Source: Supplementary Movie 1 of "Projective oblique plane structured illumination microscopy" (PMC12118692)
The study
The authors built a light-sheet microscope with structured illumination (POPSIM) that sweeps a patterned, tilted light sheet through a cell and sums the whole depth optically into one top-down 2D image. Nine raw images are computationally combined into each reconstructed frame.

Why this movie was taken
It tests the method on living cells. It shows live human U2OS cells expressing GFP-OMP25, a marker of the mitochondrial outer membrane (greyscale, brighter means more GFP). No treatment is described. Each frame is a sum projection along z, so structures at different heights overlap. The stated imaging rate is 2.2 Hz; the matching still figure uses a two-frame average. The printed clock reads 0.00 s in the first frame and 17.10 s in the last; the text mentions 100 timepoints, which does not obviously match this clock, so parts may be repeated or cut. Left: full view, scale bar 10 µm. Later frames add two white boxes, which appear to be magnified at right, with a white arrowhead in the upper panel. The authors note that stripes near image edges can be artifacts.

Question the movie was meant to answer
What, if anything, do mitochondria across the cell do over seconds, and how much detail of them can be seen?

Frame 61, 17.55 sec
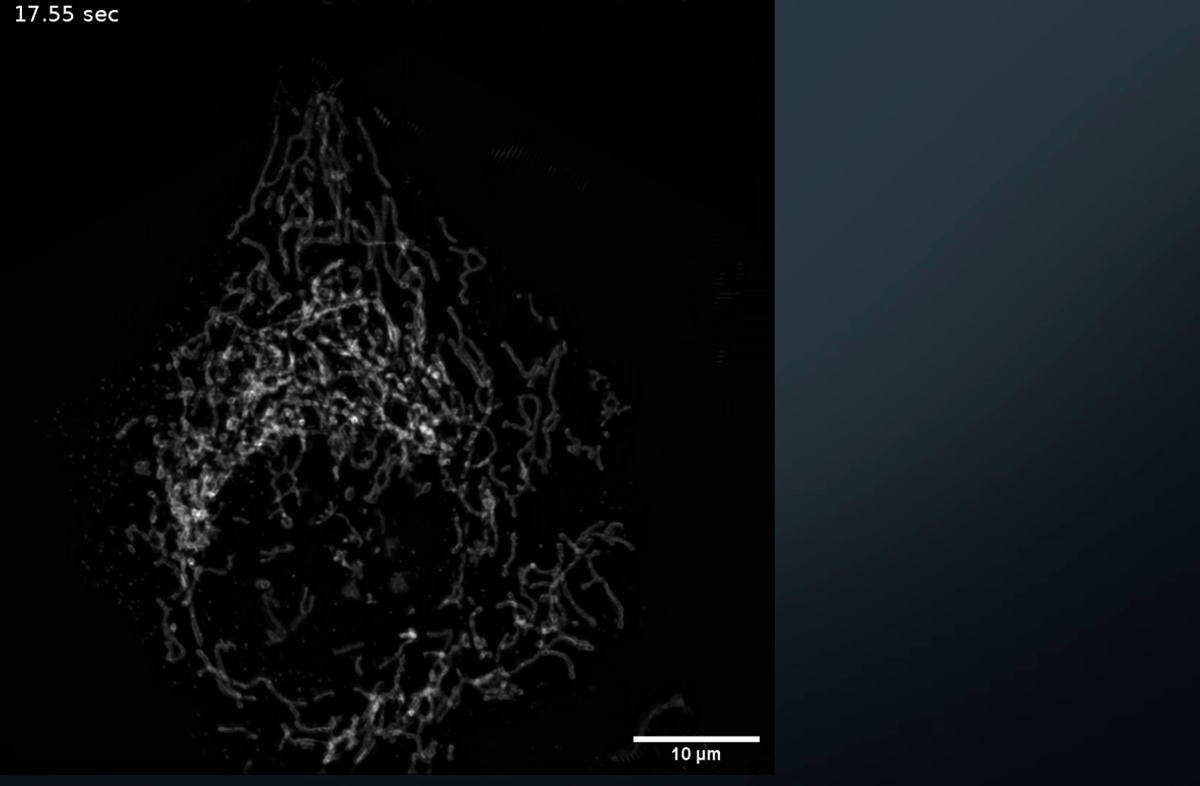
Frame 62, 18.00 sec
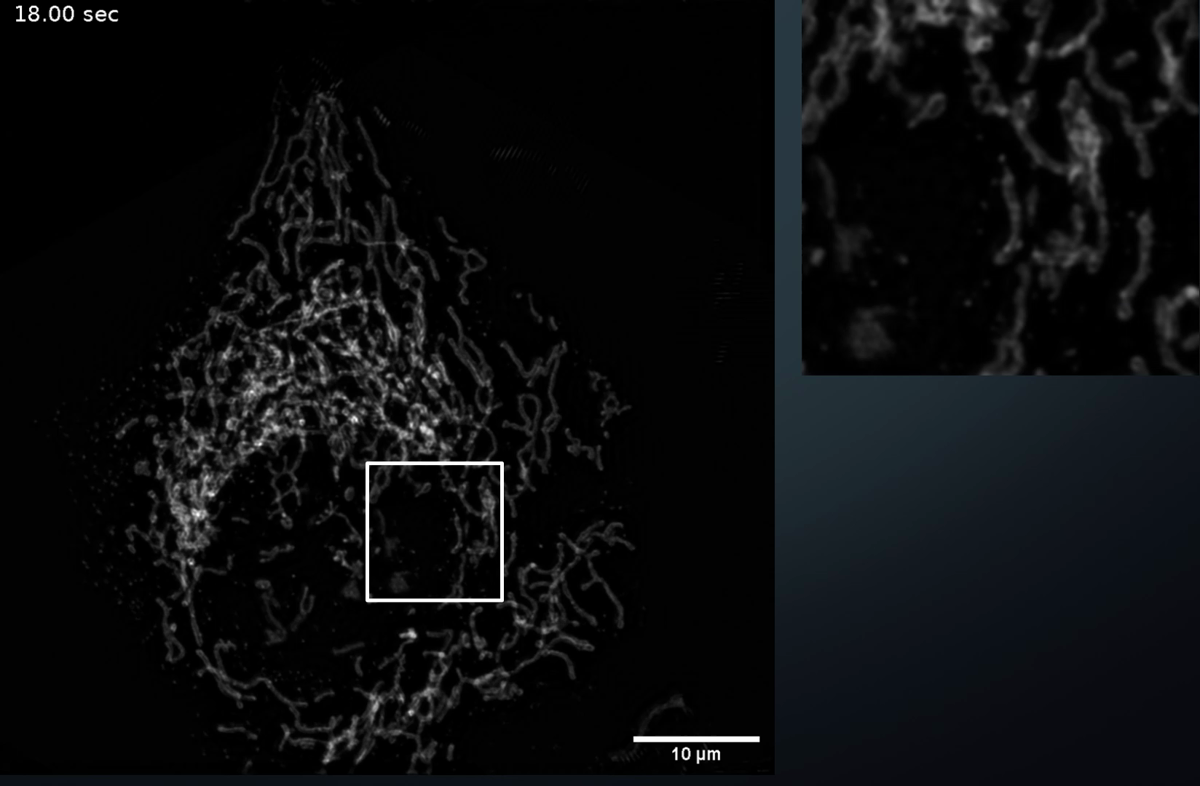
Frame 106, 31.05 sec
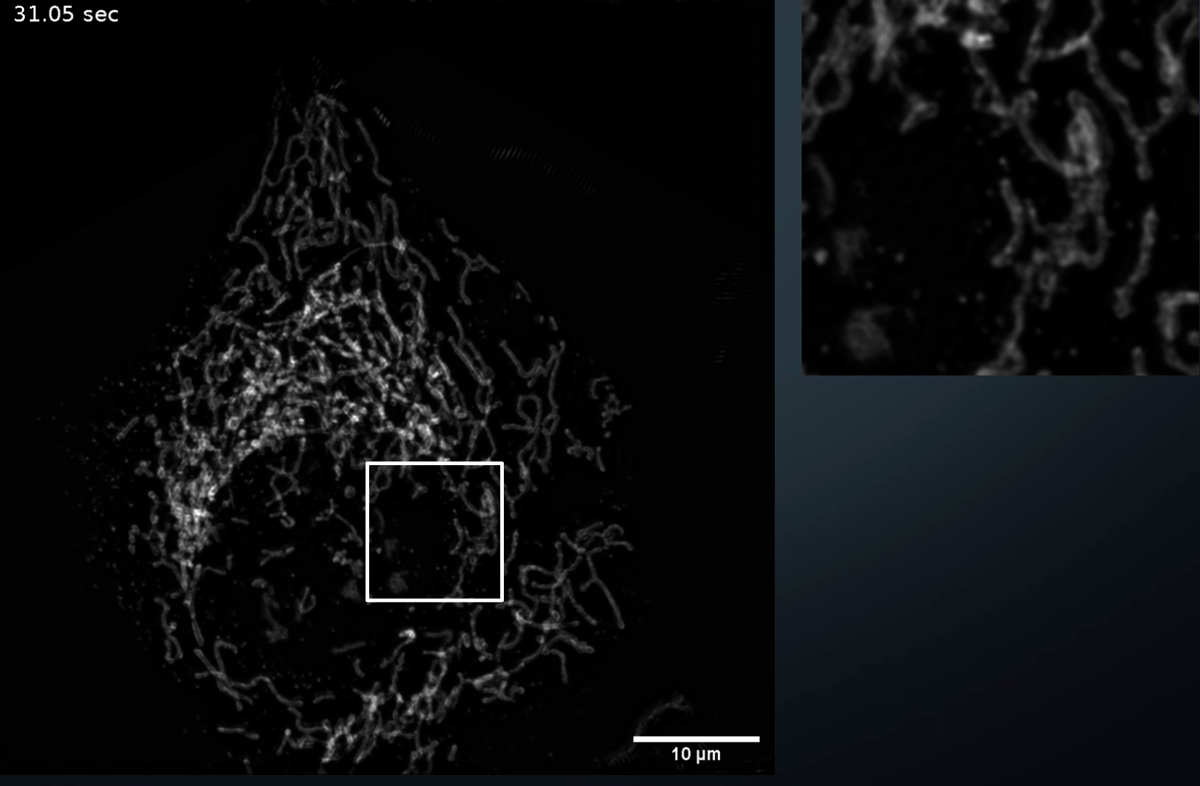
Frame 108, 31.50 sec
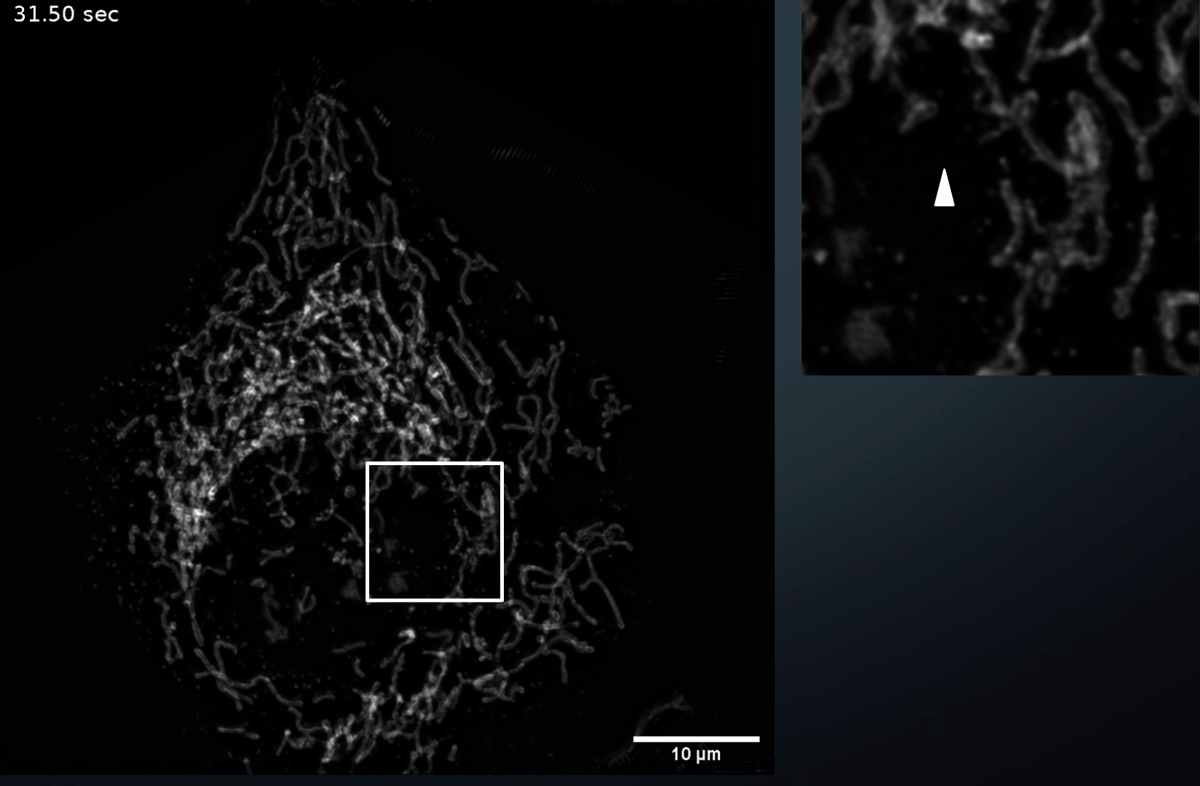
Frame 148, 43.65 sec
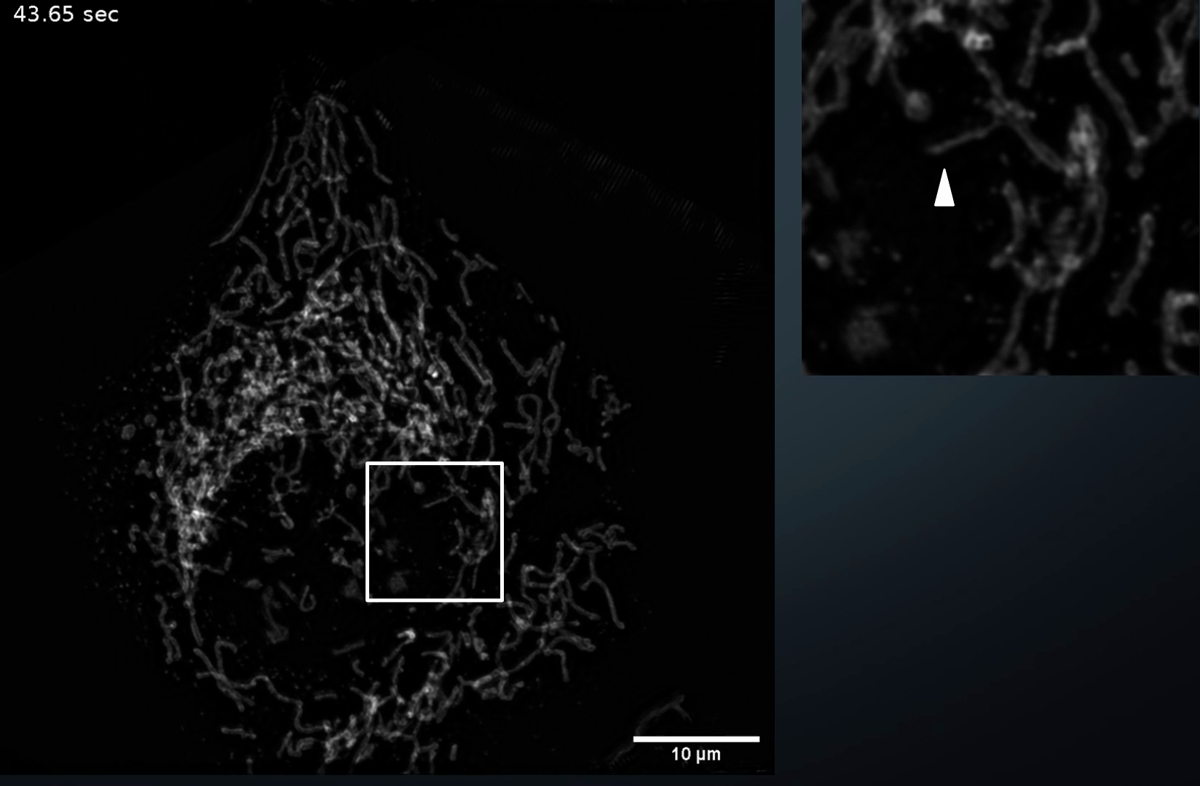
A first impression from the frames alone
A thin mitochondrial tubule grows, retracts and regrows from an anchored parent along a slightly different line. Seen: the tubule emerges at about 14-15 s, advances at about 0.2 µm/s to about 2.6 µm, loses about 1 µm by 31 s, regains most of it by about 36 s, then nearly stalls. Known: KIF5B can draw out mitochondrial tubules, and mitochondria can follow growing microtubule tips. Inference: two growth phases separated by a shrinkage could record motor detachment and re-engagement, or microtubule shrinkage and rescue. The altered line hints at a new track.

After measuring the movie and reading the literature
A mitochondrial thread grows, shrinks, then regrows
In one live human cell, one thin thread of mitochondrial membrane grew, lost about 1 µm within four seconds and then regrew while swinging about half a micrometre sideways; what moved it was not visible.

Mitochondria can put out thin membrane threads. The first reader described one that grew, shrank and regrew beside the dark nuclear area. The pixels support this, for one thread in one cell. What moves it cannot be tested here: the movie has no microtubule, EB1, motor or 3D signal.

The movie is one 43.65 s series looped about two and a half times. From the second loop the magnified panel runs ahead of the clock, so only first-loop times are safe. The thread appears at about 15-17 s, grows at a mean 0.21 µm/s to a visible 2.0 µm, nearly stalls at 24-27 s, loses 1.05 µm by 31 s, regrows at 0.225 µm/s until 35.5 s, then creeps at 0.05 µm/s. Frame-to-frame growth is uneven, 0.09-0.29 µm/s. Of two threads measured, only this one did the full cycle.

Drift is at most 0.04 µm. The images sum the cell's depth, so a tilting thread should keep its total signal; instead the total falls 3.3-fold with no matching rise per length. Signal per length does vary, 184-284, partly with overall display brightness, so this is strong but not exact. The tip path is continuous, yet a crowded base and a brightness dip at 32.4-33.3 s leave a small chance that a second thread took over.

The altered line is real but weak evidence for a new track. The angle drifts from about -28° to -10° during shortening, then the base moves about 0.23 µm as the cluster rearranges. The parent is not firmly anchored.

The first stall lies at a faint GFP dot that was there beforehand. I tested whether dots matter. Overlap by chance is 2-5% per position, but the second slow-down had no dot ahead and a neighbouring thread passed a dot without stopping. One of three does not support a role.

The retraction slows slightly, on eight points, which separates neither a shrinking microtubule from a relaxing membrane nor motors from either. The proposed mechanisms stay open.

The paper reports 'rapid protrusion and retraction of mitochondria', and its second arrowhead marks this thread. Fig. 4, the only figure of this experiment, and the supplement add no time course. KIF5B-driven extension and retraction are established; U2OS mitochondria follow growing microtubule tips; kinesin-pulled tubes in vitro retract and extend again. What is left as new is one measured time course of known behaviour.

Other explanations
1. Tip coupled to a dynamic microtubule end, about 35%. For: reversals, similar mean growth speeds in both phases; U2OS mitochondria move with growing tips, and rescues, pauses and catastrophes concentrate at mitochondrial tips. Against: the retraction decelerates (exponential over linear, AICc -46.0 vs -41.1, n=8 points), speeds vary, no microtubule label.
2. Motor detachment, elastic retraction, re-engagement, about 50%. For: KIF5B precedent; decelerating, incomplete retraction. Against: retraction (0.27, at most about 0.4 µm/s between frames) is only slightly faster than growth, and the stub stays straight. No motor data.
3. Constant length tilting in z, about 3%: integrated signal falls 3.3-fold without matching brightening; brightness scaling weakens but does not reverse this.
4. Second tubule replacing the first, about 7%: tip path continuous and the stub never vanishes. Against this reading of mine: at 32.4-33.3 s the base is crowded, signal per length dips to 203 and the base then shifts.
5. Scission of the tip, about 5%: a dot is left behind and is somewhat brighter than the one before contact, which favours some shedding; but a dot was there before contact and shortening went on for about 3 s after separation.
6. Drift, splice or repeat, under 1% in loop 1.

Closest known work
Nearest for the behaviour: PMC7478960 (opened), mitochondrial dynamic tubulation: thin tubules rapidly extended and retracted by KIF5B on microtubules. Nearest for the suggested mechanism: PMC4538849 (opened), U2OS mitochondria extending, deforming and reorienting with growing microtubule tips via Cenp-F/Miro, with rescues, pauses and catastrophes preferentially at mitochondrial tips; G2-synchronised cells with EB1, both absent here.
Also opened: PMC10998583 (extending tubule can retract or divide; includes U2OS), PMC10215794 (review), PMC7090928 (in vitro, kinesin-pulled tubes occasionally retract and extend again).
Left as new: only the measured time course and swing of one tubule in sum-projection SIM; no new principle. The 2015 tubulation paper was not found in the open collection.

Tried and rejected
Loop-2 inset times as printed: off by 1.35 s. Tip thresholds 25-30 lost the dim tubule; 15-20 used. A contiguous-ridge tip read y=325 at 23.4-26.1 s, across a dim stretch; the threshold-15 tip was used instead. Retraction shape as a motor-versus-microtubule test: too few points. Dot as a trigger: tested, 1 of 3, not kept as a claim. Common growth speed of both tubules: holds only after the upper tubule's faster first second or so, so not kept. Near-coincident start of the upper tubule and the regrowth: n=1, not pursued. U2OS microtubule growth speed: no paper opened, no match claimed.

